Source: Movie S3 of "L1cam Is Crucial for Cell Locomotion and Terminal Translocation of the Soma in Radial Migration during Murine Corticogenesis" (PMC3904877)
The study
The authors electroporate shRNA plasmids into the embryonic mouse (C57BL/6J) forebrain in utero at E13.5, then film labelled neurons in cultured coronal slices (200 µm) to test what knocking down L1 does to neuronal migration.

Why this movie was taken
It is the control, with neurons carrying a scrambled, non-targeting shRNA (shNC), filmed in the cortical plate. For this part of the study, slices were cut at E15.5 and filmed for up to 24 h. The plasmid also encodes hMGFP, so transfected cells fluoresce; here the grey scale is inverted and they appear dark on a pale background. Single panel. Each frame should be a merge of about 20 confocal Z-sections, taken every 10 min; no clock is visible in the two frames seen. A black line crosses the top; it is unlabelled but probably marks the cortical (pial) surface, as a dotted line does in the paper's figures. A scale bar without a value is seen in the first frame.

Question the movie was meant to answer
How do the soma and leading process of control neurons behave over time in the cortical plate?

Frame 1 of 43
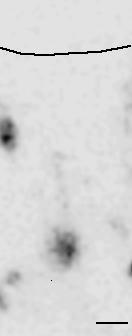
These are young cortical neurons born near the ventricle around E13.5 and now in the cortical plate, on their way to the pial surface. Such a neuron normally extends a leading process toward the pia, often along a radial glial fibre. Microtubule motors and actomyosin then pull or push the nucleus and soma into it, so the cell advances in steps. Near the top, many neurons switch to terminal translocation: the process tip anchors in the marginal zone and shortens as the soma rises. L1, a surface adhesion molecule coupled to the actin-spectrin cytoskeleton through ankyrin, could help the process grip its surroundings. Because the scrambled shRNA should leave L1 intact, this movie sets the baseline for the knockdown.

At the start, the central neuron is still deep, with a broad, rounded soma well below the probable pial line. A faint, broken trace of hMGFP runs from its top toward the pia and fades partway, probably its leading process; the thin distal part may be too dim to detect, so its true tip is unknown. A neighbour lies closer to the pia, with its soma elongated along the radial axis, as expected of a migrating cell. Polarity is suggested here, but movement is not yet shown.

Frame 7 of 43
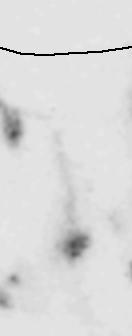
Over about an hour, the central neuron builds its leading process while its soma makes almost no net progress toward the pia. The earlier faint trace is now a continuous process joined to the soma, which supports calling it the leading process. Its detectable end stays at about the same depth for most of the hour, then reaches further toward the pia in the last two frames. This could be new growth, with microtubules extending behind an actin-rich tip, or hMGFP filling a distal part that was previously too dim; a shift in focus could also contribute.

The soma changes outline and shifts slightly sideways, partly perhaps through slice drift, so it is not inert. It has probably not yet begun a nuclear step: in other migrating neurons, process extension and somal movement are often uncoupled, with the soma pausing between advances.

The neighbour nearer the pia also hardly rises, though a slanting process becomes visible on its pial side.

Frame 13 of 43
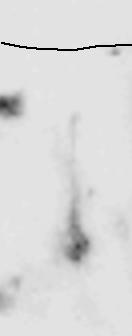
The two neurons are now in different phases of the migration cycle. Over about an hour, the one nearer the pia makes a somal step: hMGFP gathers at the pial end of its elongated cell body, the rear fades, and within about 30 minutes the soma is compact and higher. The rise exceeds the small shift of the surface line. Probably actomyosin squeezes the rear while dynein pulls the nucleus forward. It then rises only slightly and shows a short pial-side projection.

The central soma stays at its depth while its leading process strengthens. The process base fills with hMGFP, is briefly swollen midway through, and then tapers smoothly into the soma. Such dilations often hold the centrosome and Golgi before a nuclear step, but neither is labelled. The tip's reach fluctuates, with little clear net growth. Its distal part becomes more upright, with a faint strand left along the old slant, which suggests branching or rerouting, though focus could contribute.

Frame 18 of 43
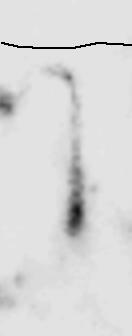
The central neuron now completes a two-part advance: the leading process extends first and the soma follows. Over the first 20 minutes its tip climbs quickly to just beneath the probable pial line while the soma stays put, and the faint strand along the old route dwindles, so the upright route is the one the cell keeps. The tip then stops rising, thickens, and by the end bends into a branch-like extension running nearly parallel to the surface. It has probably reached the marginal zone, where an actin-rich tip can spread and grip.

Once the tip has stalled, the soma steps. It lengthens radially, its rear fades, and within about 20 minutes it is slimmer, more compact and higher, with the process base broad and hMGFP-filled. The whole cell also brightens by more than half, so part of this filling is probably the cell coming better into the imaged depth. The radial distance from soma to bend shortens, as expected if the tip is anchored and dynein and rear actomyosin bring the nucleus forward. This suggests that terminal translocation may be starting, though one step cannot establish it.

The neighbour comes no closer to the pia, although a thin slanting process reappears.

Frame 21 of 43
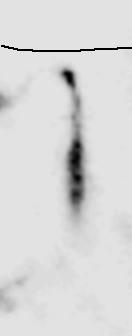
The central neuron starts a second somal advance while its leading tip holds position just below the probable pial line, so the process between them shortens. This strengthens the case for terminal translocation; in other work the soma also pauses briefly after the process reaches the marginal zone and then moves quickly along the shortening process (PMC7644909). For the first 10 minutes the soma hardly moves. Over the next 20 its rear rises and hMGFP fills the process base, leaving a long, spindle-shaped cell body nearer the pia, with only a faint trail behind. Rear actomyosin contraction and dynein pulling on the nucleus could both contribute, but neither is labelled.

The tip remodels first: its surface-parallel extension withdraws over about 20 minutes, leaving a compact, hMGFP-rich swelling at the bend. The earlier idea that this branch provides the grip therefore weakens; it looks more like a transient probe, with the hold probably at the swelling. Cytoplasm from the retracting branch, and perhaps from the shortening process, may fill it, but the whole cell brightens by about 40%, so a change in focus probably adds much of the signal.

The neighbour makes no clear radial step. Less of it remains in view, while tissue marks at the same edge of the field stay put, so it is probably moving sideways or out of the imaged depth.

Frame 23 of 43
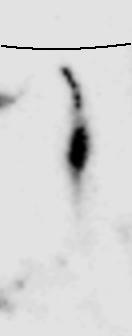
The central neuron continues its second somal advance, its fastest so far, in two phases. In the first 10 minutes its rear empties forward: the long spindle condenses into a rounded, hMGFP-dense soma whose pial end has not moved, with a small remnant behind it. In the next 10 minutes the front pushes into the base of the leading process, the remnant clears, and only a faint, tapering trailing process remains. Rear-first compaction fits actomyosin squeezing the cell body, with dynein perhaps drawing the nucleus forward afterward, although the nucleus is not visible. A focus change could add to the soma's brightness.

The tip keeps its distance from the probable pial line while the process below it shortens, again as expected for terminal translocation. Its swelling slims into a slender, beaded segment, so the hold cannot depend on that swelling keeping its shape. The beads may be cytoplasm or organelles bunching as the process shortens.

The neighbour comes further into view but does not rise.

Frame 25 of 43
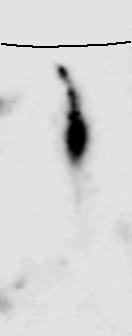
The central neuron keeps translocating but begins to slow: its soma climbs by clearly more than the surface line shifts, with most of the rise in the first 10 minutes and less in the second. The leading tip stays about the same distance below the probable pial line. The process between them shortens again, as expected if the tip is held and the soma is drawn up to it. No clear pause separates this rise from the previous one, so the two belong to one continuing advance. The slowing may mean that less slack or less contractile process is left ahead of the soma, but force is not reported here.

The soma keeps its compact spindle shape while its trailing process fades further near the cell body; thinning, retraction or a focus change would all look like this. In front, the beads first blur into a broader, fainter swelling. Then hMGFP fills the pale process base and a small, lumpy bulge appears at the soma's pial pole. Shortening may be packing cytoplasm and membrane there, or organelles such as Golgi may be gathering ahead of the nucleus; focus could add to the brightening.

The neighbour fades at the field edge without rising. Tissue marks at that edge stay put, so slice drift is an unlikely cause; it is probably leaving the view sideways or in depth.

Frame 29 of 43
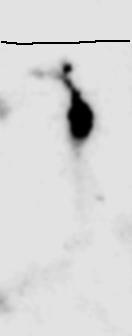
The central neuron keeps translocating, more slowly than in its fast phase but without stopping, while its held tip starts to branch. In the first 10 minutes the rear lifts and the lumpy pial bulge merges into a smooth cell body. The rear then keeps rising in small steps, the last about as large as the first, while the soma broadens and the process ahead becomes a short, thick neck. The broadening may reflect the soma taking in the shortening process, or focus and signal saturation.

The tip first puts out a side extension and bends into it. By 30 minutes a second, pia-directed prong makes a fork, and hMGFP then concentrates in this bud while the side branch grows longer and fainter. Actin-driven sprouting is likely. In other work, leading processes become apical dendrites that branch near the pia (PMC5440592), so this may be an early sign, but the previous branch withdrew.

A faint strand still trails the soma, with little further loss of signal close behind it, so the cell appears to leave a trailing process in place as it moves rather than pulling it in.

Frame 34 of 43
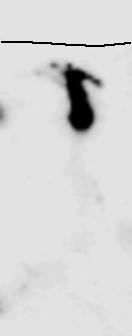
The central neuron is now mainly remodelling its leading tip into several branches, while its soma pauses and then moves forward a little. For the first 20 minutes the soma holds its depth and hMGFP fills the pia-directed bud. The bud then bends away from the older side branch and, over the last 20 to 30 minutes, sends out a tapering branch that slopes back from the pia. The older branch persists as faint, changing strands, and a small new prong appears on the pial side. Actin-driven sprouting, perhaps followed by microtubule entry, is likely. Having several branches at once strengthens the case for early dendrite formation, though their stability is unproven.

As the new branch grows, the soma's rear lifts but its widest part rises little, and the neck becomes a thick column. Cytoplasm, and possibly the nucleus, may be moving into the process; brightening and saturation could exaggerate its width. The tip gains little depth, so the hold survives this remodelling. The trailing strand near the soma fades further.

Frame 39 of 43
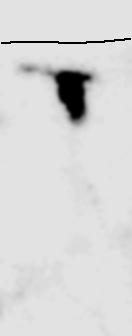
The central neuron moves most of its cell body into the thickened leading process, nearing the end of terminal translocation. For 30 minutes the rear bulb creeps up only slightly. Over the next 20 the neck disappears, the rear narrows to a blunt taper and the widest part shifts to the pial half. The nucleus has probably moved forward, pushed by rear actomyosin or pulled by dynein, but saturated hMGFP hides it.

The pial end broadens and flattens parallel to the surface, and sits slightly further from the probable pial line than before. The cell therefore shortens mainly from behind, though its anchor may be yielding a little under tension.

Branches continue to turn over. The pial prong disappears, and the newer branch swings parallel to the surface, becomes beaded and withdraws to a stub, while the older one lengthens along the surface. Loss of the new branch weakens my case that several stable dendrites were forming; selection among exploratory branches fits better, though fading could partly reflect focus.

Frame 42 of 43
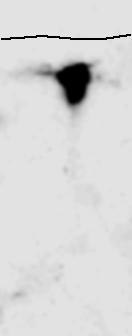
The central neuron has taken up nearly all of its leading process, so branches now emerge directly from a compact, wedge-shaped cell body, as expected at the end of terminal translocation. Over the first 20 minutes the rear rises while the pial end gains little, so the cell shortens mainly from behind. In the last 10 minutes both ends rise, beyond any shift of the surface line. Rear actomyosin, and perhaps dynein acting on the hidden nucleus, could drive the shortening. The late rise does not support my suggestion of a yielding anchor, though reshaping of the pial end could also produce it.

The stub merges into the soma within 10 minutes. The older branch then fills with hMGFP at its base before becoming fainter and divided. Opposite it, faint spots and a small shoulder prong appear, probably new thin processes. Continued turnover fits early dendrite exploration, but none is shown to stabilise.

A faint strand becomes clearer directly behind the rear in the last 20 minutes, after being barely detectable there. The emptying rear may be drawing out into it, or a process that was already there may have filled or come into focus. It could be a future axon, since the trailing process normally becomes one (PMC5440592).

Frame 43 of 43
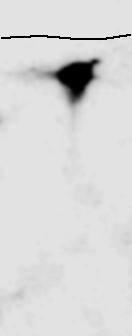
The central neuron ends the movie drawing its rear forward into a cell body just below the probable pial line, while it changes which processes it extends. In this last 10 minutes the rounded rear empties into a pointed taper and the soma broadens slightly parallel to the surface. Its pial edge hardly rises and the surface line stays put, so this is mainly rear-driven reshaping. Actomyosin squeezing probably moves cytoplasm forward, perhaps with the nucleus, though saturation hides it.

The shoulder prong becomes a short, hMGFP-filled, blunt-tipped process, probably through actin-driven growth, though focus may contribute. The older branch dims near its base. The spots opposite largely disappear, which weakens my reading of them as new processes. The rear taper runs into the faint trailing strand, supporting its attachment to the cell but not its identity as an axon.

Over about 7 hours, this control neuron extends its leading process, holds the tip near the pia and brings its soma up to it, as expected for terminal translocation.

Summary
A migrating cortical neuron extends a leading process toward the pia and then brings its soma forward into it. Microtubules and actin probably build the process. Dynein and rear actomyosin probably move the nucleus, though none of these is labelled.

For about 2 h the central neuron's soma stayed deep while its leading process became continuous and stronger. From 2 h to 2 h 20 min the tip climbed to just below the probable pial line, and the soma then made its first step by 2 h 50 min. After a pause of about 10 minutes it rose fastest, until about 3 h 30 min. Between 2 h 50 min and 4 h the distance to the line fell by about half for the soma's widest part and by over a third for its rear, while the tip's distance barely changed, so the process shortened. This is the pattern expected of terminal translocation.

From about 4 h the soma rose at roughly a third of its top speed, then more slowly still after 4 h 40 min, and the tip put out and withdrew branches. From 5.5 to 7 h the rear was drawn forward, leaving a wedge-shaped cell body near the pia, with a thin trailing strand that became visible again in the last 20 to 30 minutes.

The cell's detected hMGFP more than doubled during the rise, so some apparent filling of the process and soma is probably the cell coming into the imaged depth.

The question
The movie answers the question clearly for one control neuron but only partly for control neurons in general. In this cell the leading process reaches toward the pia first (frames 1–18). The soma then rises toward a tip that holds its depth (frames 18–29), and the process is finally almost absorbed into the cell body while branches turn over (frames 29–43). The neighbour made one somal step (frames 7–13) and was then lost at the field edge.

Anchoring is inferred from the tip's steady position, and the surface line is unlabelled. The nucleus is not visible. Somal translocation of early-born neurons looks similar (PMC5410752), so the mode is not proven. In the knockdown Movie S4, one neuron keeps a long process ending near the line through all 73 frames while its soma gains nothing and ends farther from the line. This contrast fits a need for L1 in pulling up the soma, but compares only single cells.

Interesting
1. The tip keeps its depth although its branches and swelling come and go. Branches of the leading process have been proposed to anchor it (PMC5440592), and integrin binding to fibronectin helps (PMC5410752). Here the grip outlasts each branch, so it may lie in a small, persistent adhesion or be shared among branches in turn. Moderately sure. Test: image tagged adhesion proteins and actin, then cut the process by laser below the tip; recoil would show tension.

2. The soma barely advances until the tip nears the pia, then steps, pauses briefly, rises quickly and slows as the process shortens. A pause and rapid rise after the process reaches the marginal zone is known (PMC7644909). Tip contact may trigger the movement, but Movie S4 suggests a process end near the pia is not enough when L1 is reduced. Low to moderate confidence, from one cell in each condition. Test: measure the delay between arrival and movement in many cells with a nuclear marker and a centrosome marker, and block adhesion or Reelin signalling.

3. Branches start before the soma finishes rising, and a faint strand trails behind for parts of the movie. Dendrite exploration may overlap migration, and the strand could be a future axon. Fairly sure of the overlap, unsure of both identities. Test: follow cells for longer with membrane, axonal and dendritic markers.

